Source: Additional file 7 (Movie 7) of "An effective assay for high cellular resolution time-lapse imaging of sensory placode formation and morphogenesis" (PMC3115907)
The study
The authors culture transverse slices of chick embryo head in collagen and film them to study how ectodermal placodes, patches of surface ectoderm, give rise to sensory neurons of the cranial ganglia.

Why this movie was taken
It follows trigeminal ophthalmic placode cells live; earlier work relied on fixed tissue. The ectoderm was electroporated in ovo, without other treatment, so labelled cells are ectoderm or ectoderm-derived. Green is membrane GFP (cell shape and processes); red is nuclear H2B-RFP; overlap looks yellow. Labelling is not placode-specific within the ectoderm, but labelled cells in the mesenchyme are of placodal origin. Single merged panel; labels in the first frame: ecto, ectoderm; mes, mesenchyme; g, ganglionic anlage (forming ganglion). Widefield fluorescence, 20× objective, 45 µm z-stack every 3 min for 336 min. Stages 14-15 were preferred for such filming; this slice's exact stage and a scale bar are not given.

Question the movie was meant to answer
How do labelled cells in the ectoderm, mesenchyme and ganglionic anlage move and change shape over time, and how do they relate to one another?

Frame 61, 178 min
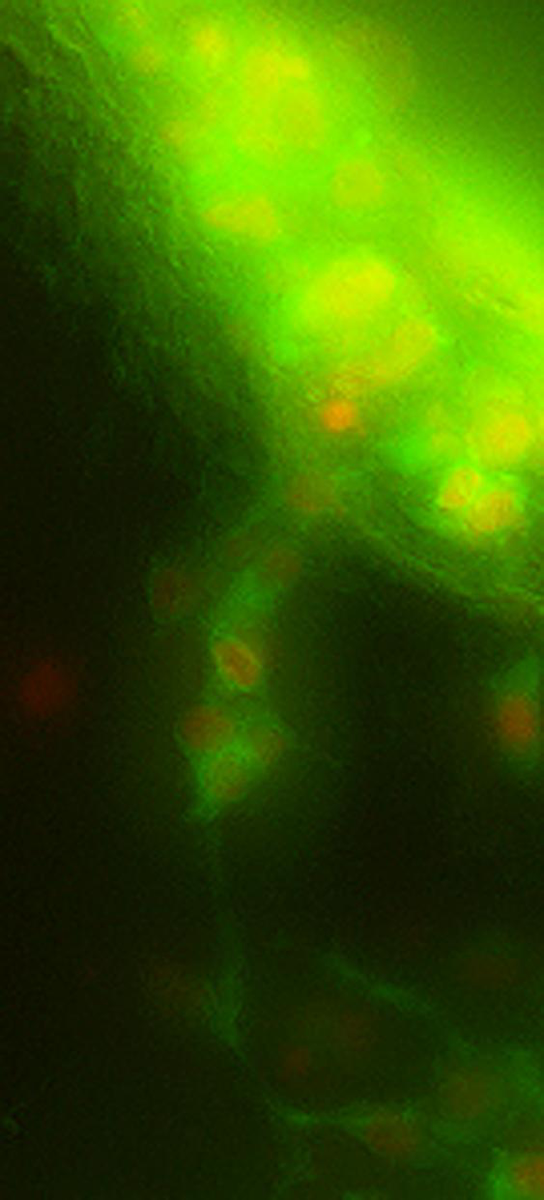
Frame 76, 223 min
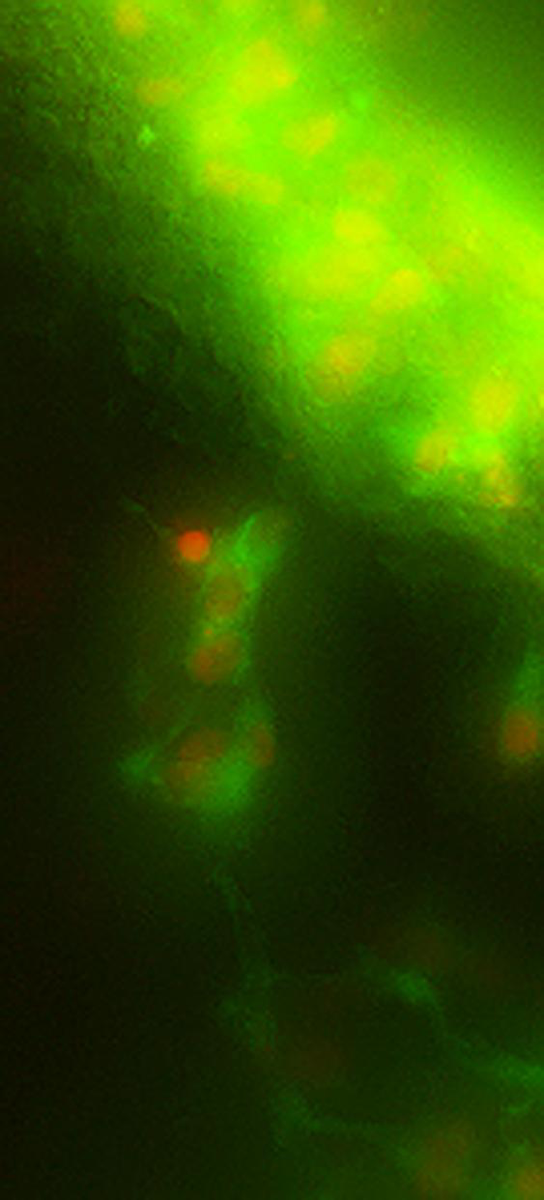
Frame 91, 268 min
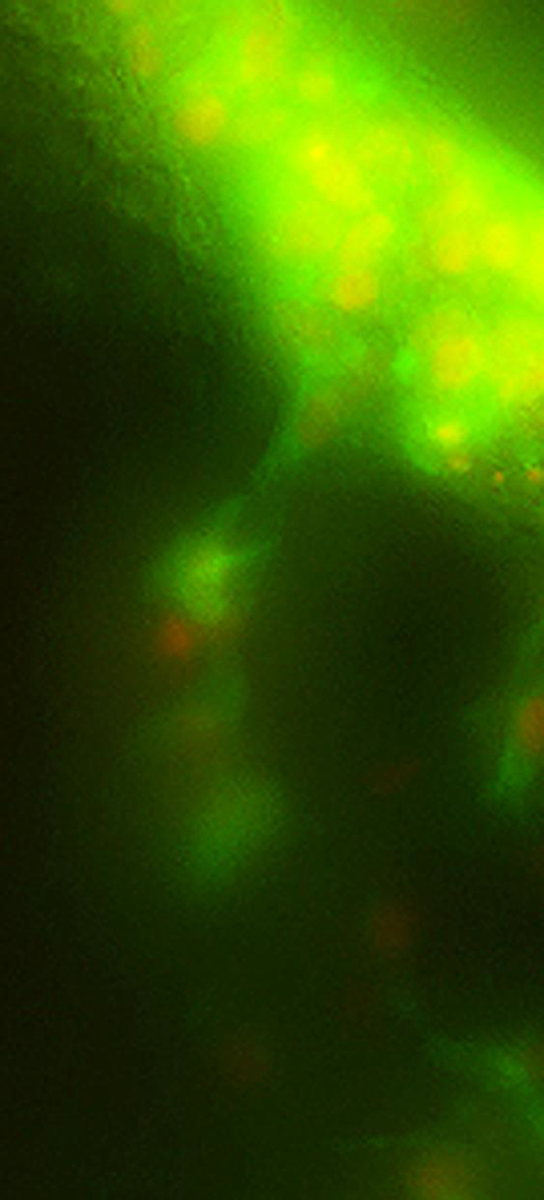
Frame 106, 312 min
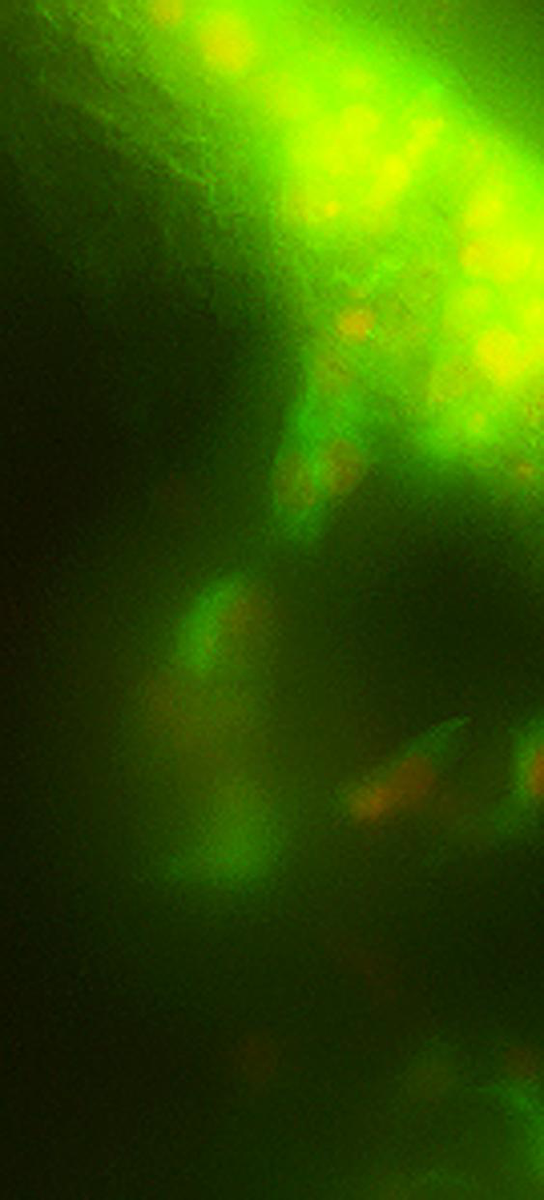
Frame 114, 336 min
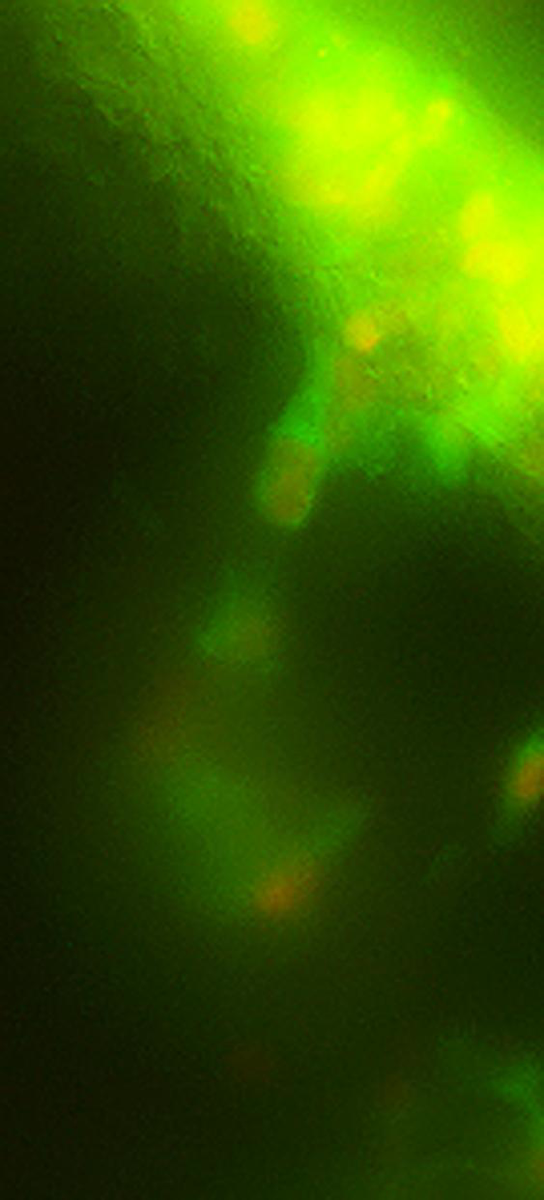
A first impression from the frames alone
A second compact, intense nucleus takes position at the same exit, about two hours after the first. Seen: at about 172-190 min a small, intense H2B nucleus sits at the ectodermal side of the gap before leaving. At about 306-336 min another small nucleus, brighter and more compact than its neighbours, lies just behind the neck, apparently having shifted there from deeper in the ectoderm after about 297 min. The notes call it only a possible next recruit. Inference: two similar bodies at one site raise the possibility that compact, bright chromatin is a recurring state of some leaving cells (squeezing, or differentiating with condensed chromatin), or that the exit also expels dying cells. Two instances could also be coincidence, or a nucleus seen end-on.

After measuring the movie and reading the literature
Compact bright nuclei at exit may be dying
Two small bright nuclear bodies appear beside the gap where chick placode cells leave the surface layer in one filmed slice, but only one is seen to leave, other leaving cells measured there have ordinary nuclei, and nearby nuclei break up, so dying-cell remains are the likelier but untested explanation.

Three tests that this finding needs could not be run: a death marker, the z-stack and an independent slice. All opened movies show one slice. What follows separates what is seen from what is inferred.

Cells of the trigeminal placode leave the chick head ectoderm through a shared gap. The first reader saw a small bright nucleus at this gap twice. Two of two bodies are there; one of two leaves before the film ends. From 309 to 336 min the second body measures about 900 px when it segments alone, against about 1900-2700 px for ordinary nuclei. It does not arrive after 297 min: a bar splits visually from a nuclear pair at about 286 min, and it or several similar bodies then jump up to 60 px per frame before settling. Drift and focus do not explain this, but identity across those frames is uncertain. Its signal is about 40% of the presumed parent's, which does not support simple compaction.

The first body is clearer: median 831 px, very bright, and round for at least 72 min, long after leaving the gap. Three of four leaving nuclei measured here are larger and dimmer, so compactness is not general among leavers.

The context favours death. Two adjacent ordinary nuclei close to the exit turn into beads between about 200 and 250 min. Other small bright bodies lie away from the exit, although most are smaller than the first body. A third compact body leaves at another exit, inside or against a bipolar cell that has its own larger nucleus; this is one case of three.

Several results go the other way. The first body never fragments, its signal is not below a chain neighbour's (138 against 100), it moves with the chain, and the authors tracked it as a placodal cell. Its missing GFP rim was judged by eye.

The paper shows the first body in Movie 6 and appears to present the third event in Figure 2C as division then ingression. It does not discuss death or compact nuclei. Clearance and basal loss of dying epithelial cells are known elsewhere, from abstract openings only.

I put dying nuclei or apoptotic bodies at 0.55, an ordinary small or bright nucleus at 0.20, a leaving-cell state at 0.15, mitosis at 0.08 and imaging artefact at 0.02. Two bodies at one exit may be coincidence. The useful point is modest: bright bodies in this slice should be checked before being counted as healthy ingressing neurons.

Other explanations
A. Compact chromatin as a state of some leaving cells (squeezing, differentiation), 0.15. For: body 1 total signal is conserved relative to a chain neighbour; it moves with the chain. Against: 3 of 4 measured leaving nuclei are not compact; body 1 stays compact long after leaving the gap. A rare differentiating state is not excluded. 
B. Ordinary small or high-expressing nucleus, or one seen end-on, 0.20. For: H2B level varies by cell, widefield view of a 45 um stack, body 2 touches other nuclei. Against: body 1 stays small (686-915 px when alone) through 25 frames while it moves, against 1472-2729 px for others. Not excluded for body 2. 
C. Mitotic plate or daughter, 0.08. For: bar shape of body 2 at frame 98; mitosis is reported here. Against: no sister pair or re-expansion in the following 48 min; the paper cites about 30 min for mitosis. 
D. Drift, refocus, splice or saturation, 0.02 (24 against).

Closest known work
Opened: PMC3115907 only (the source). Same: the exit, and body 1 tracked as an ingressing placodal cell. Left as new: its compactness relative to other leavers, body 2, and breaking nuclei nearby. 
Not opened, only the abstract openings returned by search: 
PMC6031350: apoptosis remodels the posterior placodal area in mouse; differs in species, placode and no exit site. 
PMC13522565: live zebrafish epithelia clear apoptotic cells; differs in species, no neuron exit. 
PMC10108703: says naturally dying epithelial cells in Drosophila are mostly extruded basally; differs in tissue. 
PMC10651105: otic neuroblast delamination in zebrafish by live imaging; compact nuclei not mentioned in the opening. 
Since these were not read, they are leads. The search does not establish absence from print.

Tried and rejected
Stage drift and focus change: rejected. Saturation and duplicate frames: rejected. Conserved integrated signal for body 2: not found, crowded. For body 1 no measurement before compaction was possible, as it is inside a cluster. Automatic count in Movie 6 also picks drawn labels in frame 1, misses body 1 under its dot and was not tested for false positives; only late dot-free frames are used and no rate or enrichment is claimed. The 'pair right' track slipped and was replaced by single-frame measures. GFP rim profile not measured; by eye only. Call budget prevented a further test.

